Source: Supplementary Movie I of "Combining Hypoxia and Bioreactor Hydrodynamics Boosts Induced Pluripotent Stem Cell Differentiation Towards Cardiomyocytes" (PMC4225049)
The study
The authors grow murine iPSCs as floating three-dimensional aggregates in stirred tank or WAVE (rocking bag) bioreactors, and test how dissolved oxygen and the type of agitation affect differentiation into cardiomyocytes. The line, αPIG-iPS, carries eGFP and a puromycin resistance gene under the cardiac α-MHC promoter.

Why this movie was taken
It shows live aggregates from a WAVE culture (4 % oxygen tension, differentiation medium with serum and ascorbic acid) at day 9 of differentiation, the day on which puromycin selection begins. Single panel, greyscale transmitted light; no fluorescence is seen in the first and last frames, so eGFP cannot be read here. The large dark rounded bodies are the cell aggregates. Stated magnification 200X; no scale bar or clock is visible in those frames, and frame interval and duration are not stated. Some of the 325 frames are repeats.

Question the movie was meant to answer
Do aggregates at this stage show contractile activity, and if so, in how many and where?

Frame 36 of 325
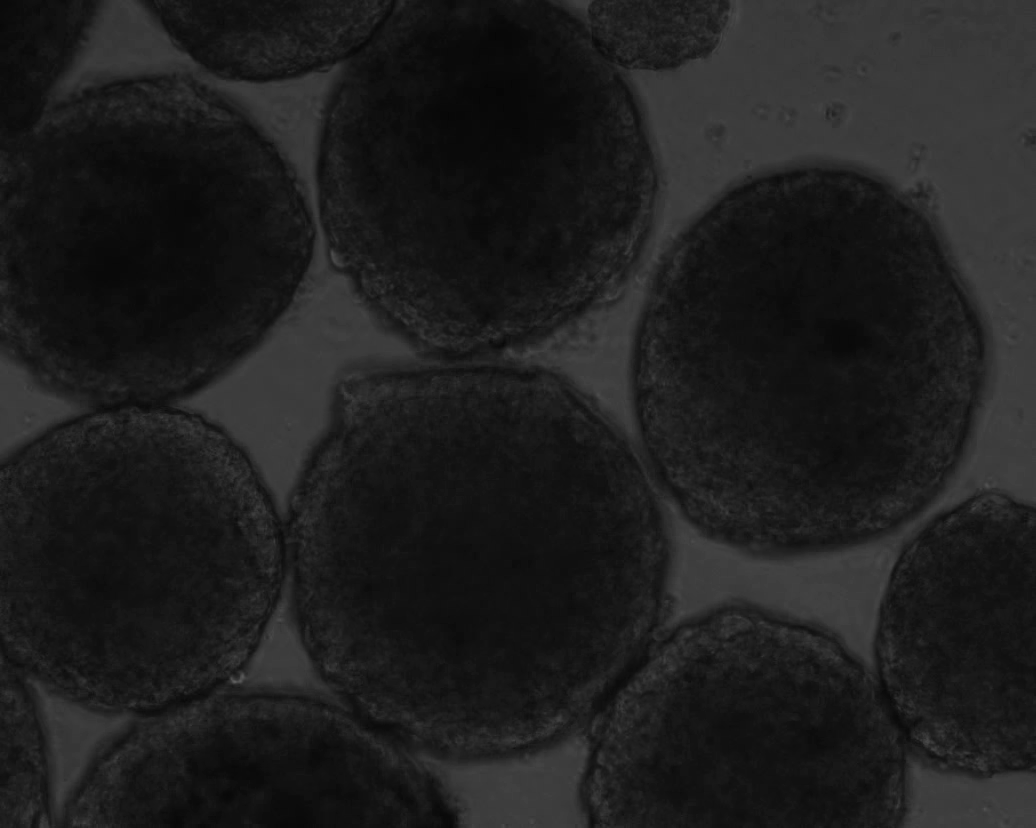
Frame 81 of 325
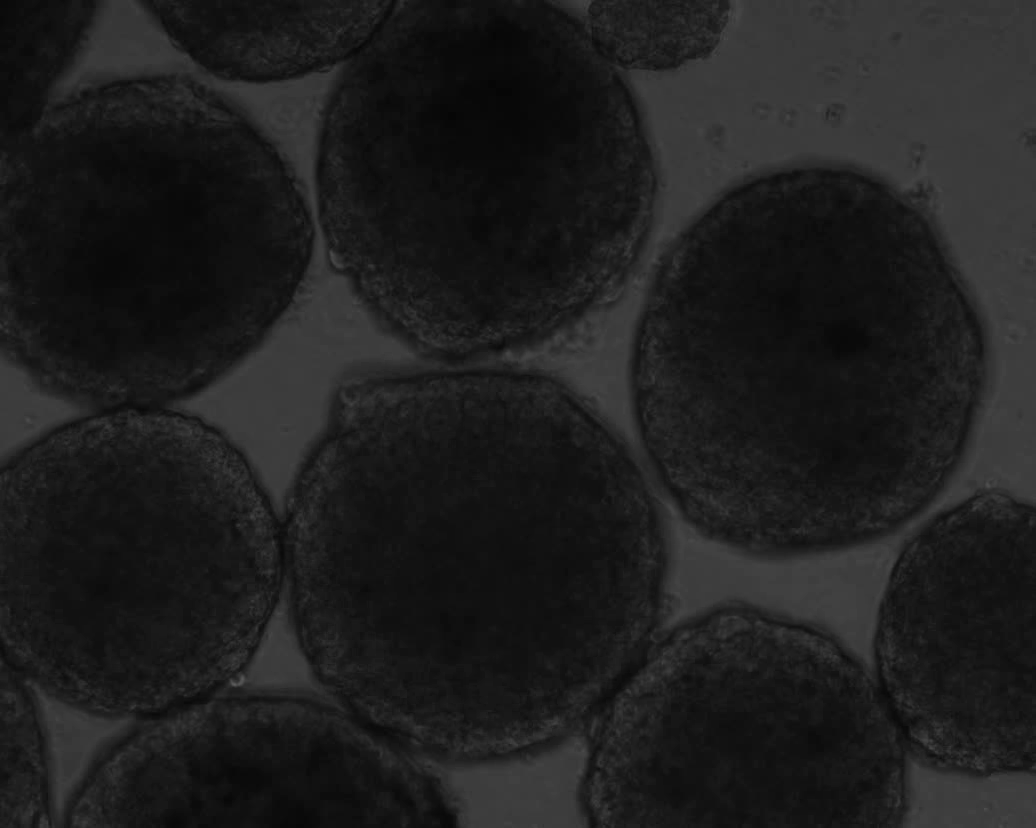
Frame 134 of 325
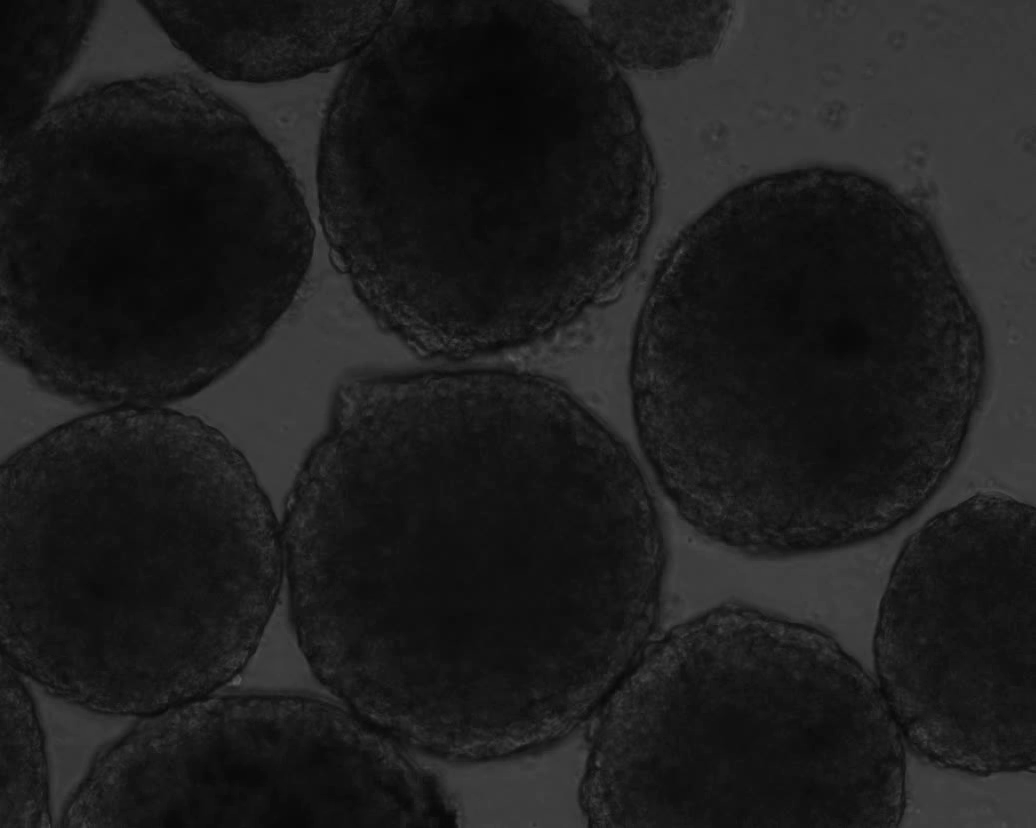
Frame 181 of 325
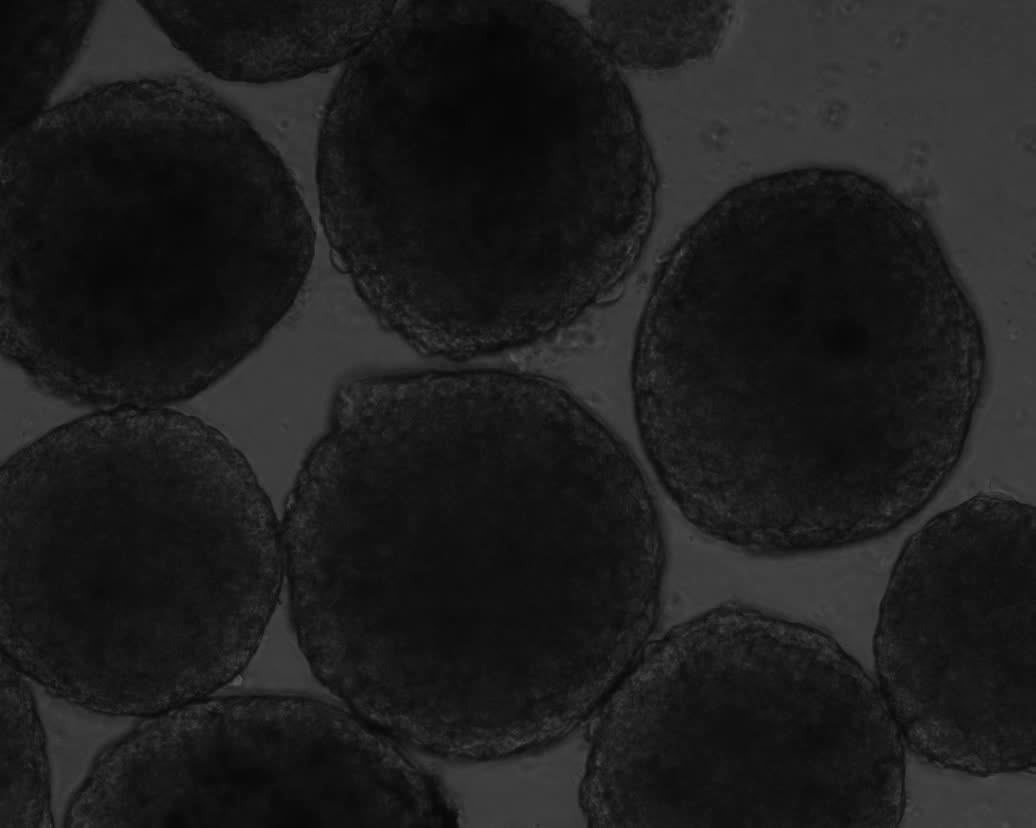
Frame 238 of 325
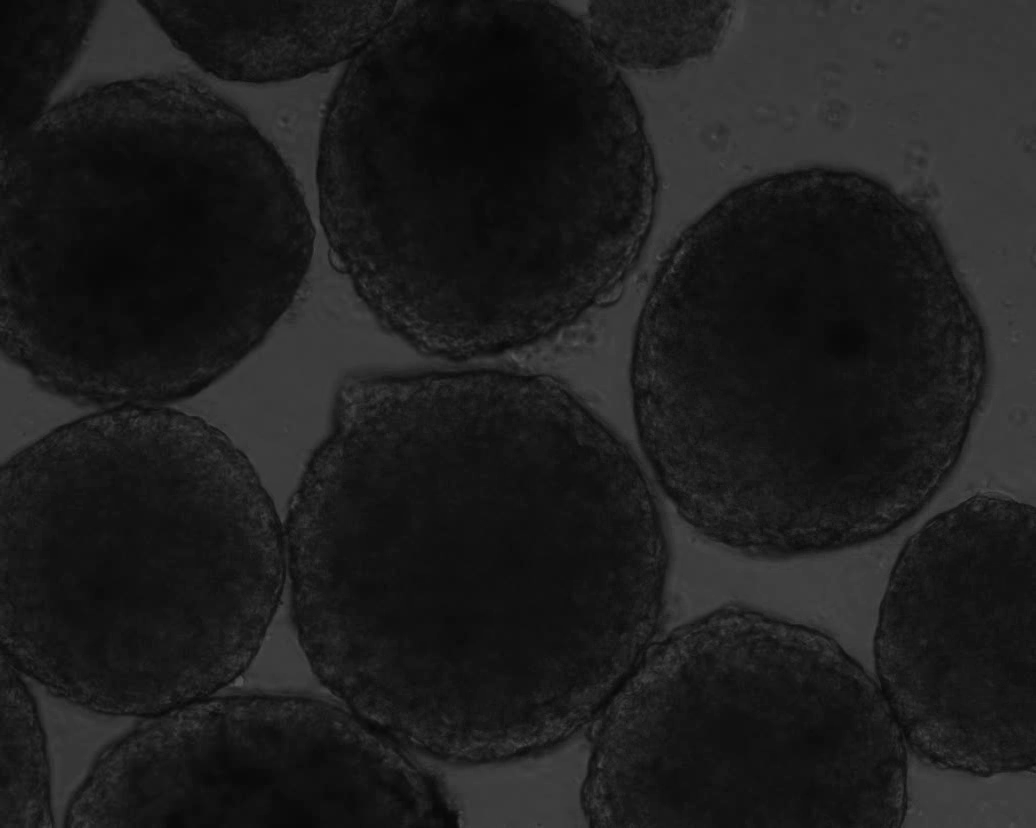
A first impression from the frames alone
Touching pair moves in phase, then out of phase, then in phase again, with one long pause at each switch. Frames and notes: both move together near 35 and 74. The lower one barely shifts near 113, then lifts the central one near 136, 176 and 213, between central beats near 113, 158, 197 and 238. They coincide again near 277 and 316. The kymograph across the central upper rim shows displacement at these times. Inference: the lower aggregate's intervals are about 39, 62, 40, 37, 64, 39 frames, so each pause of about 1.6 intervals moves it roughly half a cycle, and two pauses restore the original relation. That could be chance between similar clocks, or weak coupling with two preferred phases (in phase and near antiphase). The summary treats the pair as simply independent. With only two switches, coupling is a hypothesis.

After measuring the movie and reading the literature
Touching heart-cell balls: timing switch without proven coupling
Two touching balls of beating heart cells move together, then about half a beat apart, then together again, because one of them takes two long pauses; another ball that does not touch them pauses in the same way, so this short movie does not show that the pair influence each other's rhythm.

One touching pair in one movie supports everything below: seven beats of the lower aggregate, eight of the central one, two pauses. Isolated aggregates, separation of the pair and calcium recording are needed to test coupling and are not available.

The first reader saw the large central aggregate and the one below it move together, then alternately, then together again. Tracking confirms this. The lower one contracts at frames 34, 72, 135, 174, 212, 277 and 315; the central one beats every 38-45 frames. Two pauses of 63 and 65 frames, about 1.65 of the lower one's usual 38.4, move it to mid-cycle (0.51, 0.40, 0.38) and back (0.05, 0.04). A template of its own beat reaches 1.1-1.3 at beats and at most 0.18 in the pauses. Other aggregates keep steady time, so no splice made them.

The two touch or overlap and push each other: when only the lower one beats, central and left neighbours are carried upward. Pushing is seen; an effect on rhythm is not.

Against coupling: an aggregate away from the pair, at the top left, makes two equally clean pauses of 63 and 60 frames. A second, at the upper left, has 61- and 60-frame gaps, but weak movements inside them mean I no longer count it. The mid-cycle phase drifts by about an eighth of a cycle. Surrogate tests give p from 0.04 to 0.1, and other pairs score as well. A mid-cycle push goes with a longer central cycle in one of three cases.

For coupling: p is 0.04 when only the start time is shifted; four in-phase beats agree within about two frames; the longest central cycle (44.9) holds the first mid-cycle push; the central body changes shape somewhat during the lower one's beats. The top-left control touches other neighbours and is cut by the frame edge, as is the lower aggregate, so an unseen focus is possible in both.

The cause of the pauses is untested. They are too short for one dropped beat; Wenckebach-like block would fit, but a hidden-clock test fails to beat shuffled intervals.

Movies II and III contain no touching pair. All seven figures and the supplement's captions lack aggregate beat timing. The nearest paper, PMC8313529, reports independent uncompressed spheroid pairs, synchrony under compression and arrests; PMC9541716 reports long pauses in mouse cultures. Best reading, about 70%: independent clocks in contact, with pauses of one member.

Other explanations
1. Weak electrical or mechanical coupling with two preferred phases, about 15%. For: contact or overlap, pushing, in-phase timing within about 2 frames at 4 beats, matched periods, shift-only p 0.04, one lengthened Central cycle. Against: drift, delay in only 1 of 3 cycles, p 0.09-0.095 when intervals are shuffled, similar scores in other pairs, clean pauses in TopL.
2. Wenckebach-like exit block from a faster hidden pacemaker, as cause of the pauses. For: clean pauses in BotL and TopL (4 of 4) are under 2x base, so not a simple dropped beat. Against: hidden-clock fit does not beat shuffled intervals (p 0.09 BotL, 0.74 TopL, 0.11 UL). Compatible with independence; cannot tell.
3. An unseen second focus: BotL and TopL are both cut by the frame edge, so the pause may be only of the visible part. Cannot be excluded.
4. Splice or repeated frames: excluded as cause, since Right and FarRight stay regular.
5. One body drives all shared movement: fits the out-of-phase stretch; not the in-phase beats, where both have their own shape change.

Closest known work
Nearest, PMC8313529 (passages opened): human cardiac spheroid pairs beat independently when uncompressed (0.86 and 1.54 Hz) and synchronise mechanically under compression, with irregular stretches and temporary arrests. Same: paired beating spheroids, independence versus coupling, interruptions. Differs: human cells, no direct contact, imposed compression. Left as new: only the in / half-cycle / in sequence in one uncompressed mouse pair, explained by one member's pauses. It cites Ypey 1979 on coupling of paired embryonic heart aggregates (not opened).
PMC9541716 (passages opened): murine cardiomyocyte cultures have irregular intervals with longer pauses; interval length correlates with activation-pattern changes. Same: spontaneous pauses in mouse cells. Differs: cultures on electrode arrays.
PMC4710702 and PMC10915086, opened in part: no matching passage in what was read.
PMC8178324, PMC5797104: abstracts only; cluster synchronisation, and mechanical entrainment with a bursting regime.

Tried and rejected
UL as a second clean control: rejected after a check, and a check had already listed small UL peaks at 72 and 207, inside its pauses. Divergence as Central's beat marker (nearly flat); dx of its left side used. Automatic Central onsets dropped one at 212.5 and had missed one; hand-corrected in a check, as were Left and Top, whose intervals are not used as evidence of pauses. Brightness steps: whole-frame mean steady, background corner at most 0.8 with no beat-like peaks. Hidden regular driver: no better than shuffled intervals. Movie III as a pause control: too coarse, and a monolayer.

